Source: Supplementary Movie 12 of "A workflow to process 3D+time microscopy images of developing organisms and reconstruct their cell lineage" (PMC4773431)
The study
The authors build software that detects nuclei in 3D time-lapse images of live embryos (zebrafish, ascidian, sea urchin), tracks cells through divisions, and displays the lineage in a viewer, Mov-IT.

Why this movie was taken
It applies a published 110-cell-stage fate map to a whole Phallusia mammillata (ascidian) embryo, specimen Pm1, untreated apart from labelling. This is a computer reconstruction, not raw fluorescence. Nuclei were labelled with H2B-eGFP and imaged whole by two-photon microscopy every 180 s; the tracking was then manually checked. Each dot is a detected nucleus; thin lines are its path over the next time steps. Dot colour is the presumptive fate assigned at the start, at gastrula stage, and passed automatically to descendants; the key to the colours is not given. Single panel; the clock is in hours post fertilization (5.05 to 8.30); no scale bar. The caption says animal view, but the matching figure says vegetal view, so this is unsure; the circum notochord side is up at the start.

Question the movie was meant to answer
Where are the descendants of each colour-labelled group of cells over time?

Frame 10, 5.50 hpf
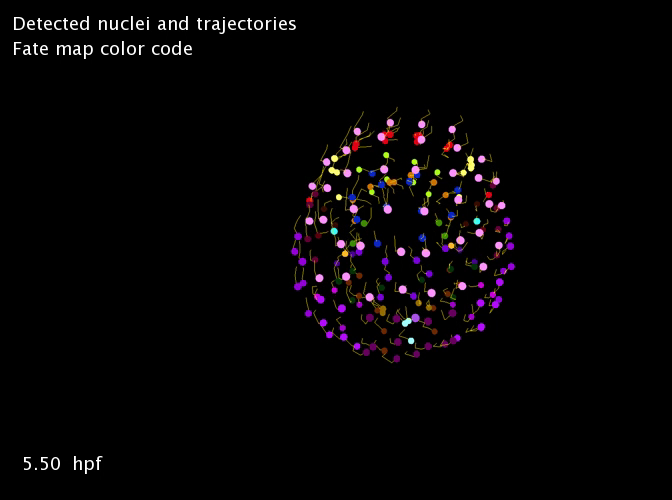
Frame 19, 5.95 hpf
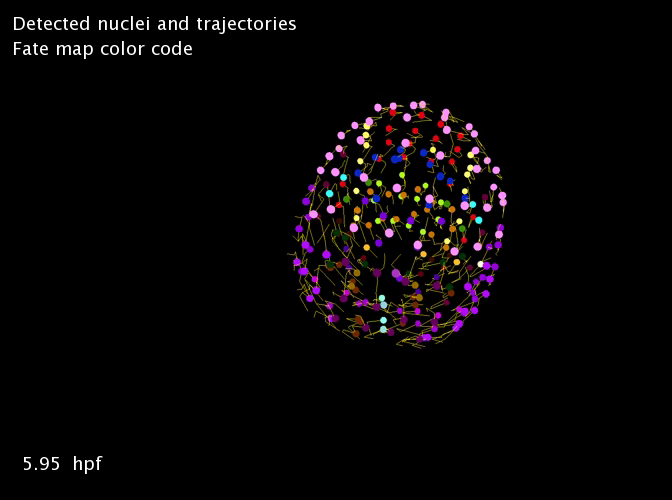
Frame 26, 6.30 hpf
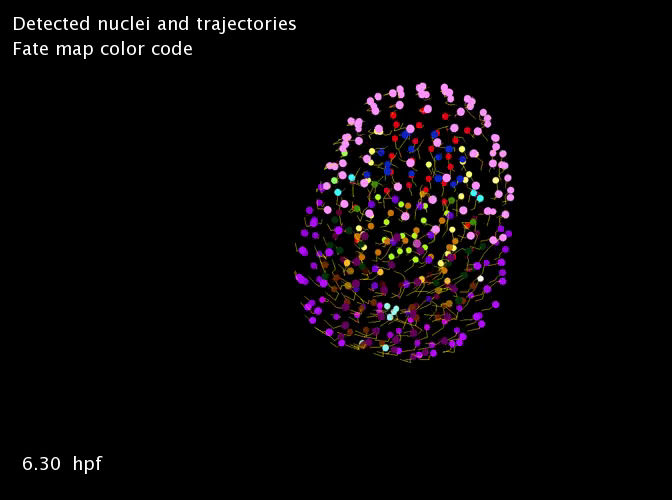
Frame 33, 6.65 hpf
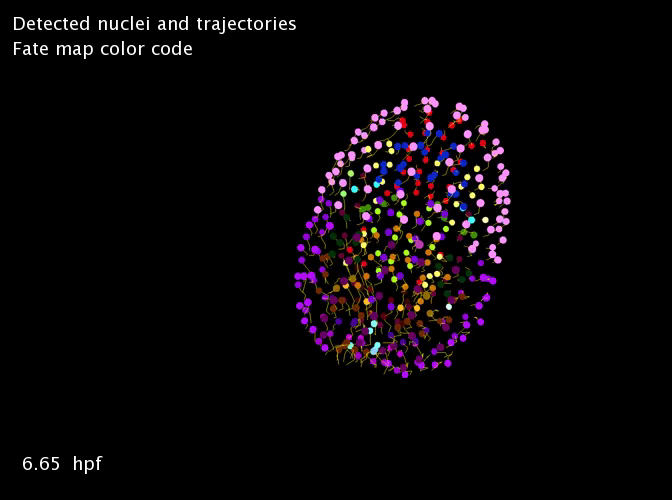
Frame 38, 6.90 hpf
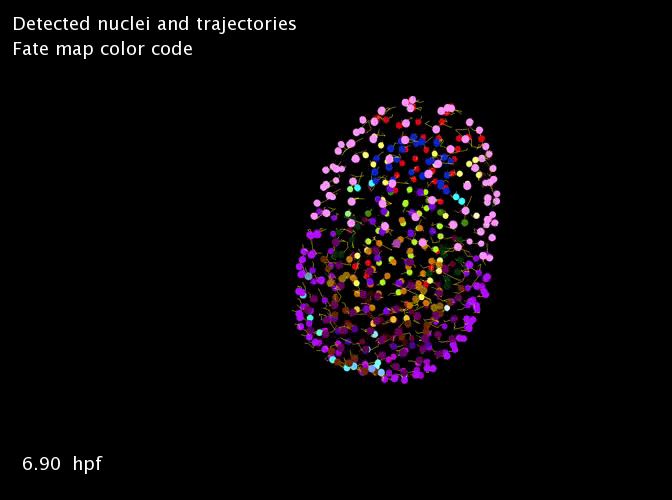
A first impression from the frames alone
Posterior epidermis leads every division round, and its lead appears to grow. Seen: nuclear counts rise in posterior before anterior epidermis near 5.25-5.35, 5.95-6.20 and 6.75-7.10 hpf, with lags of roughly 3, 6 and 15 minutes by projected counts; late in the movie only tail epidermis gains nuclei. Known: Ciona epidermis shifts from near-synchronous to patterned mitosis around neurulation through changes in cell-cycle phase lengths. Inference: a growing lag suggests a regional difference in cycle length that accumulates, perhaps with a further step at neurulation, rather than one fixed delay. A 3-minute sampling step leaves the first lag poorly resolved.

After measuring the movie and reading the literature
Tail skin divides ahead of head skin
In one sea-squirt embryo the future tail skin divided before the future head skin in three of three recorded rounds, and the gap was clearly wider in the third round (about 11 to 15 minutes) than in the first two (about 3 to 6 minutes).

What is missing comes first: this is one embryo, timed by regional averages every three minutes. Division times of individual cells and a second embryo would decide the matter, and neither is available in these files.

A sea-squirt embryo covers itself with a single sheet of skin, its front from one set of founder cells and its back from another. The first reader noticed that rear nuclei double before front ones and that the delay seems to grow. The order is real in three of three rounds. In the fate-map movie the pink front nuclei step up at 5.32, 6.09 and 7.05 hours, the combined rear colours at 5.25, 6.02 and 6.83. In the raw nuclei of the same embryo, rear cells are in metaphase while most front cells are not yet condensed, so tracking errors did not make it.

The growth needs more care. Raw nuclei give lags of 2.6, 6.4 and 15.4 minutes, and both increases hold at three of three thresholds and on both lateral halves. The colour map agrees that the third lag is larger (10.6 to 13.3 minutes) but shows none of the growth between the first two (4.1 to 3.8, or 4.3 to 4.6). A single inherited delay is therefore excluded by round three; steady growth from the start is likely, not settled. Whether the front slows extra around neurulation, beyond a constant difference, holds at two of three thresholds.

In space the pattern looks nearer to two blocks than to a smooth wave: halves of each field differ by under two minutes. But that test omits the transition zone, round three changes over some 20-30% of body length, and round one looks more graded. Matching the border to the founder lineages is inference.

Late in the film mitoses lie mostly in the tail. That does not show that the head has stopped, because it is not yet due, and the tail tip is nearly silent, so the rearmost cells do not lead the fourth round.

The source paper does not report this. Supplementary Fig. 3 pools all tissues; it is compatible in trend, but its shortest cycles are longer than my intervals, which I could not explain. Fig. 2e-h was not opened. A rear-to-front wave of epidermal mitosis during neurulation is known in Ciona, attributed to GATAb, AP-2 and cdc25. What is left is the species, the earlier onset and the lag sizes, unless the original Ciona papers, which I could not open, already cover them. Mechanism was not tested here.

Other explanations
1. Reconstruction artefact: rejected for the main effect, since raw metaphases and anaphases show the same order. Probability 0.03.
2. One fixed delay: rejected by round 3 (L3-L2 at least 3.6 min at 3 of 3 thresholds; 3.8 to 10.6 min in the colour map). Probability 0.04.
3. Constant delay in rounds 1-2, then a single step: fits the colour map; the raw nuclei speak against it (L2-L1 above zero at 3 of 3 thresholds). Probability 0.25.
4. Constant cycle-length difference, linear growth: predicts about 10 min in round 3; raw gives 14.5-15.4, colour map 10.6-13.3; not excluded at the 45-pixel threshold. Probability 0.3.
(3 and 4 are forms of the growing lag and overlap with the best explanation.)
5. Smooth posterior-to-anterior wave instead of two blocks: differences of 0-1.6 min within each field speak against a uniform wave, but that test leaves out the transition zone at 55-70%, and round 1 looks graded. Probability 0.3.
6. Inner tissues contaminating the posterior field: could shift a lag by minutes; creates the whole trend 0.07.
7. Head has stopped dividing at the end: not supported. About 75 min have passed since its third round, while the tail needed more than 85 min to reach its fourth; the film ends too early to tell.

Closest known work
Nearest opened: PMC12752508 (passages read). It says that during Ciona neurulation mitoses propagate in a posterior-to-anterior wave across the epidermis, patterned by GATAb and AP-2 acting on cdc25, citing Ogura & Sasakura 2016 and Ogura 2011. Same: tissue, direction, period. Left as possibly new: the species, the same order at gastrula divisions before neurulation, and lag sizes over three rounds. The cited originals were not opened; from memory (a lead only) the 2016 paper describes the 11th division and compensated phase differences before it, and so may cover earlier rounds.
PMC5319837 (passages read): Phallusia ectoderm versus endomesoderm asynchrony (15 min at the 32-cell stage) affected by Wee1; earlier stage, different axis.
PMC4690324 (passages read): Phallusia lineage by 4D microscopy; no head/tail lag in the passages seen.
PMC8718802 (passages read): Ascidiella staging; no lag in the passages seen.
PMC6457572 (searched): Wnt ectoderm patterning; no timing.
PMC13622200 (passages read): Ciona neurons and Cdc25; not epidermal timing.
PMC7237864 (Phallusia lineage to gastrula): not opened.

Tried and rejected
First counting script returned nothing, rewritten. Colour-component statistics unusable after compression. Violet dots unusable in round 3, so plum, combined posterior area and raw nuclei were used. Binned pink dots too coarse for a gradient test. Cyan and sky-blue dots appearing later in the tail have unknown identity and were excluded; if they are epidermal, posterior counts are too low. Searches found no open regional Phallusia epidermal timing paper.

